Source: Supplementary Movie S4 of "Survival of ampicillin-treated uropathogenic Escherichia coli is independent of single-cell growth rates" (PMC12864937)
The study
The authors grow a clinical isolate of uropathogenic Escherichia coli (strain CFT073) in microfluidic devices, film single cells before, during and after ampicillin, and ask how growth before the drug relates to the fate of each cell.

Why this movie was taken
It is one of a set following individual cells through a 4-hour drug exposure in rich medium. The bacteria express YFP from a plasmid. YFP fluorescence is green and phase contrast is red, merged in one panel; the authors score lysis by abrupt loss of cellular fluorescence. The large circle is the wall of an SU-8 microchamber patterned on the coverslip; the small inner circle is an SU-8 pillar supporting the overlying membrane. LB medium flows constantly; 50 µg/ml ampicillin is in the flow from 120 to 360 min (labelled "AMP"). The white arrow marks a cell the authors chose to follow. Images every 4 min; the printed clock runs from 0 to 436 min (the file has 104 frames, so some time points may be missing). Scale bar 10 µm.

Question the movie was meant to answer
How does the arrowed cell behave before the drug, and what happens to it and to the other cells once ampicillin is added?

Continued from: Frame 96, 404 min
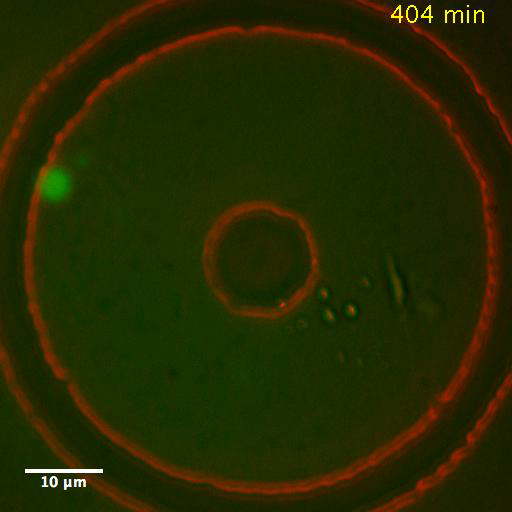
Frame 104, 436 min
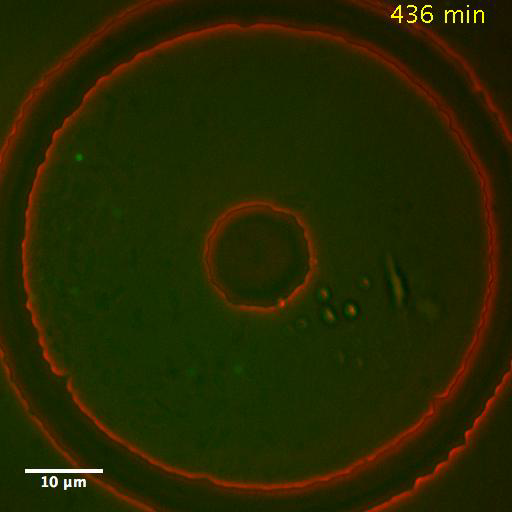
The last cell-sized survivor is lost between 424 and 428 min, over an hour after ampicillin was due to leave the flow, so removing the drug did not rescue it. At 424 min the spheroplast-like cell is still smooth, filled with YFP and about 3.9 µm across, with no rod, bud or division. Its final failure is therefore abrupt, without visible swelling or gradual leakage. Focus does not explain the loss, because the small fluorescent body nearby stays sharp. Membrane rupture without a load-bearing wall is likely, but no remnant is visible and the cell had been sliding along the chamber wall, so detachment into the flow remains possible.

No rod regrows by 436 min, and with no intact fluorescent cell left in view none is likely to; the faint specks are probably vesicles or debris. The arrowed non-grower outlasted nearly all growers yet still died during the drug. Two rods from growing lineages had lasted almost as long, and the longest-lasting cell also came from one. Pre-drug arrest therefore went with delayed death here without ensuring survival.

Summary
Uropathogenic *E. coli* elongate by inserting cross-linked peptidoglycan and divide by building septa. Ampicillin blocks cross-linking while hydrolases and turgor keep stressing the wall, so active wall growth normally speeds killing. From 0 to 120 min in LB, growing founders doubled roughly every 30 to 40 min and formed two packed colonies, while the arrowed cell and one cell on the side wall stayed near 5.8 µm without dividing. The first growers lost YFP by 124 to 128 min, scattered lysis became a wave at 144 to 148 min, and the last intact bright rods of the two colonies were gone by 196 min. Dark rod remnants suggest local wall rupture with release of cytoplasm. One damaged grower bulged and became a spheroplast-like body by 248 min. The late rods went close together: a former grower at the lower side wall between 244 and 248 min, a rod outside the chamber wall between 252 and 256, and both non-growers between 256 and 260. The spheroplast-like cell swelled during the drug, shrank after it left the flow at 360 min, and disappeared between 424 and 428 min without regrowing.

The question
The movie answers this clearly for the arrowed cell's growth and timing of loss, and partly for why it died. Before ampicillin it neither measurably elongated nor divided for 120 min, over three doublings of its neighbours (0 to 120 min). It kept its YFP through the main killing wave and was still a rod at 256 min, but had lost fluorescence by 260, leaving a faint dark rod that favours lysis. Nearly all growers in the colonies died earlier, between 124 and 196 min, but two rods from growing lineages lasted to 244 and 252 min and a spheroplast-like one to 424. Arrest therefore accompanied delayed death, not survival, and was not the only way to last. Two non-growers without an untreated control cannot separate dormancy from prior damage, or prove ampicillin killed them. In companion films from the same study, a growing and a non-growing cell each regrew, but only more than two hours after washout; here no intact fluorescent cell was left by 428 min.

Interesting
1. One grower became a sphere that widened from about 3 to over 4 µm during the drug while its total YFP stayed nearly constant, then shrank to 3.9 µm after washout. It could be a wall-deficient state that swells with water and sometimes recovers; L-form-like *E. coli* have regained rod shape after ampicillin elsewhere [PMC12074638]. The shape and dilution are clear; recovery potential is unknown. Test many such cells with a membrane-potential dye, fluorescent D-amino acids, osmoprotection and longer washout.

2. The two non-growers, far apart in the chamber, lysed within the same 4 min (256 to 260 min), and two other late rods went in the preceding 16 min. Slow residual wall turnover might set a delayed lysis clock, or something in the flow might have stressed all the weakened cells. I have low confidence: there are four cells and coincidence is possible. Test by following many arrested cells with and without drug, and by deleting hydrolases.

3. A curved grower reached about 12 µm, swelled to about 2 µm wide and lost YFP between 176 and 180 min, outlasting many siblings. Blocked division with continued elongation may postpone rupture, perhaps through SOS-linked arrest. In contrast, the lower wall rod stopped at about 6.5 µm by 128 min and lasted to 244, so growth arrest after the drug arrives may protect too. The shape changes are well supported, the mechanisms a guess. Test with an SOS reporter and *sulA* mutants.

